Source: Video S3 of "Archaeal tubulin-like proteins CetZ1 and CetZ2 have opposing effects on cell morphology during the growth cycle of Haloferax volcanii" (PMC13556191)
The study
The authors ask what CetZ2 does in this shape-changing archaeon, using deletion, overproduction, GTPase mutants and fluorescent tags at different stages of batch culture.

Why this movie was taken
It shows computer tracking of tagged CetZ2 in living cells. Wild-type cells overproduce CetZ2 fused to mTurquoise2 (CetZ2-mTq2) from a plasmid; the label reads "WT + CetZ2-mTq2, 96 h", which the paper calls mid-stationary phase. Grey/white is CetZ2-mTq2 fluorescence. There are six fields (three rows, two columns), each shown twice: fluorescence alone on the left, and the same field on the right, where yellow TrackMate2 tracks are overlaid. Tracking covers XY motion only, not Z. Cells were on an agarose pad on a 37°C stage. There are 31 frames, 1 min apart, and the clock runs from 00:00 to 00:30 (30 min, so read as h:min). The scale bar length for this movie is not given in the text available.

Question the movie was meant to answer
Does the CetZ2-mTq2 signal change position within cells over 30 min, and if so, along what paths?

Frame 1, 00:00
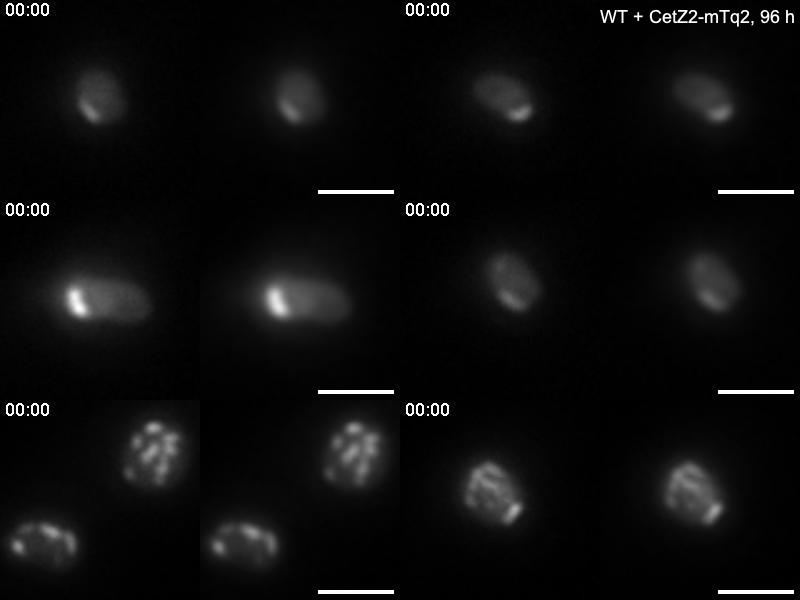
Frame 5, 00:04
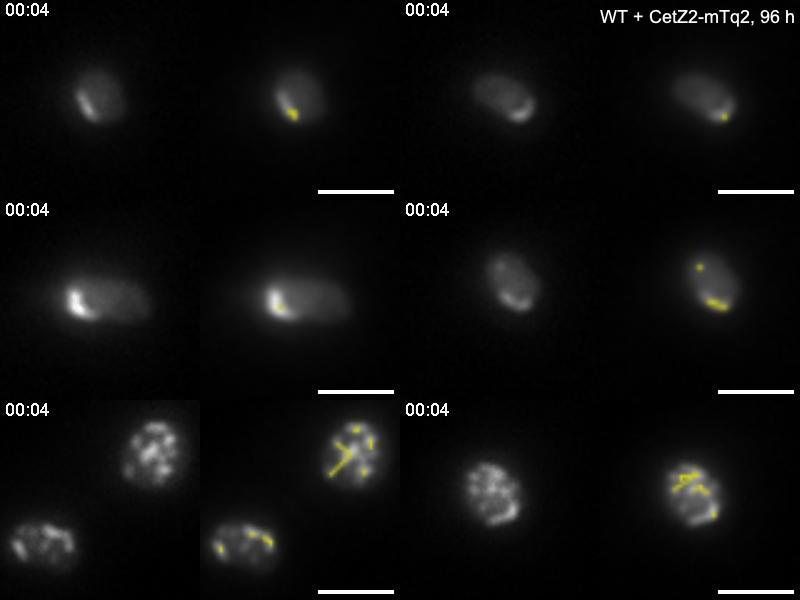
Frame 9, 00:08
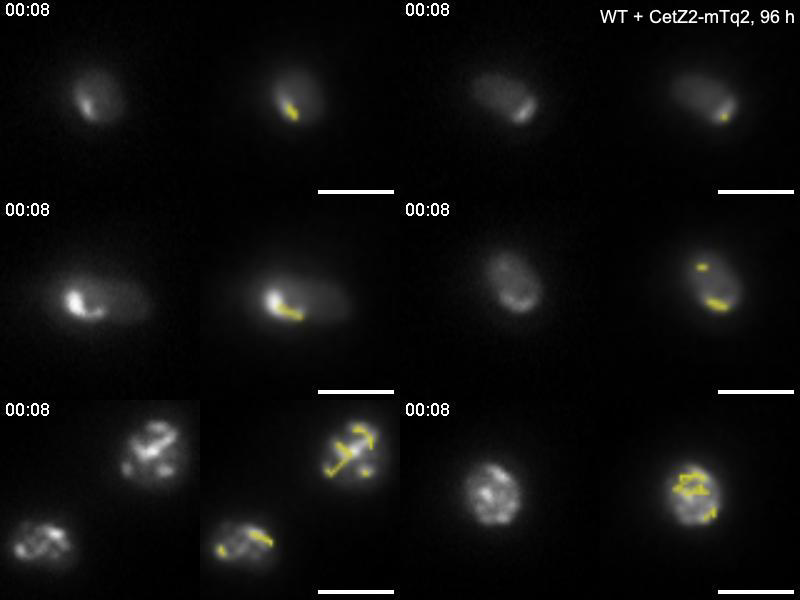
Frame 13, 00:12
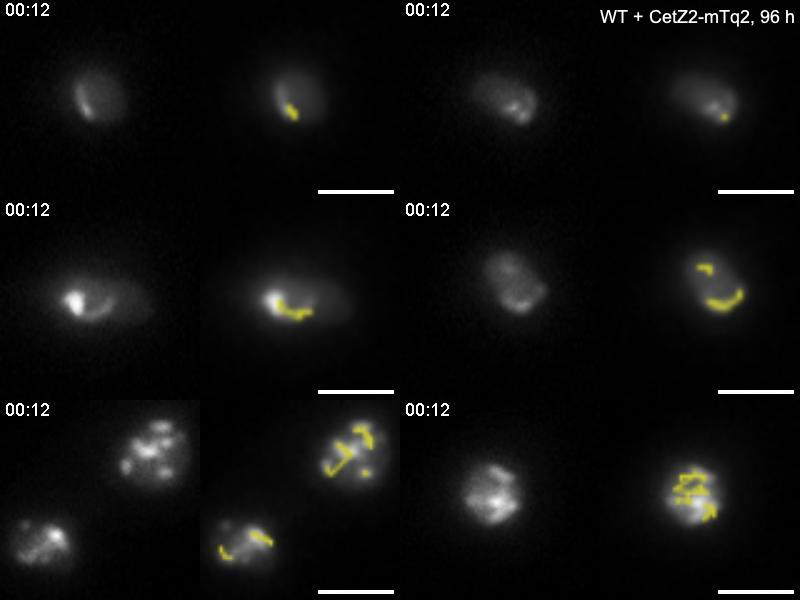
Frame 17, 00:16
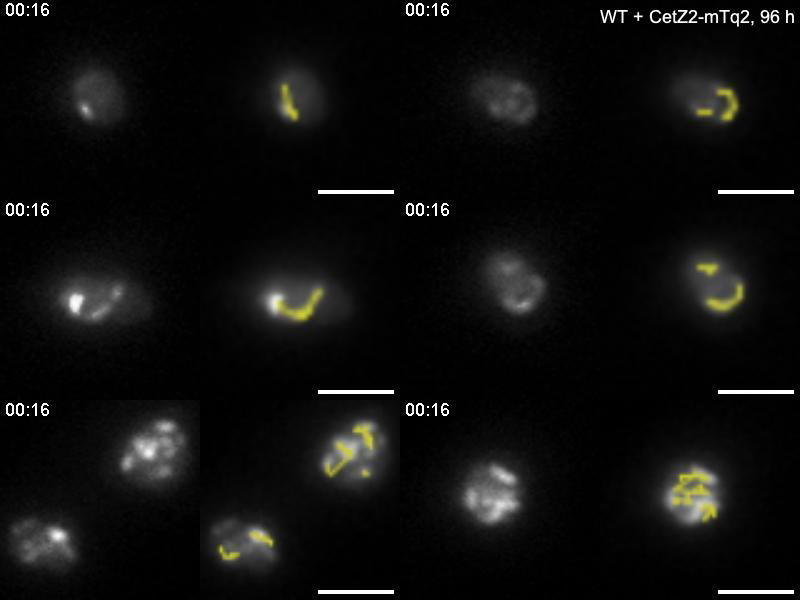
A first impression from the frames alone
CetZ2 sends a long arm out of an anchored polar patch, and the arm crosses the cell. Frames: the band across the pole extends around a corner from about 00:04, lengthens along one side to 00:12, then curls across the cell by 00:16 and straightens to a diagonal by 00:20. Meanwhile the band shrinks to a compact focus that stays at the pole. Inference: the band may be a reservoir or nucleation site from which a filament bundle grows or slides out. Because the arm crosses the cell, it either follows the camera-facing membrane or leaves the envelope, and these have different mechanical consequences. Known tubulin-family polymers can treadmill, but this has not been shown for CetZ2 by this movie.

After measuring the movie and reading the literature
CetZ2 streak extends from a fixed polar patch
In one stationary-phase archaeal cell, a bright patch of the tubulin-like protein CetZ2 stays at one end while a streak of the same protein extends from it and, as seen in a flat image, crosses the cell.

Haloferax volcanii keeps its plate shape in stationary phase with help from CetZ2, a tubulin relative. The question was whether one elongated cell truly sends a long CetZ2 arm out of an anchored polar patch.

The decisive tests for mechanism are missing: no Z-stack, no bleach mark, no raw intensities. What is seen is clear in one cell. A polar band bends round the corner by minute 4, crosses the cell in projection by minute 15 and is diagonal by minute 20. The tip advances 2.8 px/min over frames 4-21, then plateaus. The patch shrinks to a focus that stays put, and the outline is stable, so rolling or drift is unlikely though not excluded.

Two readings do not survive. The reservoir idea is untestable: the authors corrected bleaching by histogram matching, which ties each frame's brightness to the first. And the arm is not a simple steady fibre: a gap moves outward within it, but the gap vanishes into noise at frames 18-19 and 28-31. I first read this as successive launched segments; that is withdrawn, since breaking and rejoining fit equally.

Counts limit the claim. One of seven cells in this movie shows the full pattern. An automatic screen flagged 2 of 65 comparable cells in other movies, of which one is clear, an arc growing along the edge from a fixed spot, and one ambiguous; it flagged none of 83 cells in static conditions. The screen also flagged a doubtful cell in this movie. These numbers are weak.

General CetZ2 movement is well controlled. Pattern correlation after ten minutes is 0.62-0.66 in dynamic mid-stationary cells but 0.92-0.98 in the GTPase mutant, without CetZ1, with CetZ1.E218A, and at 72 or 120 h. This cell, at 0.89, is less dynamic than most.

The paper already reports circling and complex directional motion and proposes treadmilling. It also shows static bright clusters at high induction, judged unrepresentative, so the focus may be an aggregate. Native-level images show foci and short bands, no evident arm. Fig. 4 images could not be opened. Salactin, a haloarchaeal actin that grows from polar foci, is the nearest precedent outside the paper.

The scale bar is probably 2 um, not the 5 um stated: otherwise cells would be several times larger in area than Fig. S6A allows. Tip speed is then about 0.075 um/min (inference).

Verdict: a real event, best explained as reported CetZ2 dynamics, with a single-cell hint that a fixed polar cluster can be its starting point.

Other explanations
(a) Patch feeds the arm as a reservoir: about 10%. The patch shrinks as the arm appears, but histogram matching voids any budget, and a visible diffuse pool could supply it.
(b) Filament bundle slides out of the patch: about 10%. Outward gap movement fits sliding and treadmilling alike.
(c) Pre-existing filament coming into focus, or rolling: about 7%. Stable outline and progressive tip advance over about 17 min speak against it; without Z it is not excluded.
(d) The lasting focus is an overproduction aggregate beside an independent filament: about 25%, compatible with the main explanation. Fig. S4G shows a static bright polar cluster with moving CetZ2 nearby at 1 mM inducer; the authors call such clusters unlikely to be representative. Against: reported only at 1 mM or more; the Video S3 legend gives no dose; here the patch begins as a band continuous with the arm.
(e) Display artefact: under 3% for the shape change; likely for any brightness exchange.

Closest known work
Nearest: PMC13556191 (source, opened): same protein and directional motion with treadmilling proposed. Left as new: a patch that stays while an arm extends from it, in 1 cell (plus 1 weaker case in S5).
PMC10746226 (opened): Salactin, an actin homologue in Halobacterium salinarum, grows out of bright polar foci toward midcell repeatedly at 3.88 nm/s, with stationary speckles showing tip growth, then collapses. Same: polar focus with an outgrowing filament. Differs: actin, faster if the bar is 2 um, rapid collapse; no collapse here.
PMC11621097 (opened): CetZ1 polar caps and edge filaments, positioned by MinD; no polar outgrowth in the passages read.
PMC10307791, PMC13170164 (abstracts in search only): FtsZ and condensates.
The de Silva 2024 CetZ1 preprint did not come up in search and was not read.

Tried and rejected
Patch/arm budget: void under histogram matching. First kymograph: dominated by raw brightness. Claim of a second launched segment: withdrawn after the unnormalised gap test. Automatic screen: it found the tested cell, but also flagged the top-left S3 field, where by eye the polar band stays and later dots are faint in rising noise, so it gives false or doubtful hits; it also missed any case in S2 96 h and S8. Its S5 hits were checked by eye: one clear, one ambiguous. Thresholds were set by hand. Excess over static conditions is weak: 2 of 16 wild-type cells with a fixed spot, against 0 of 63.

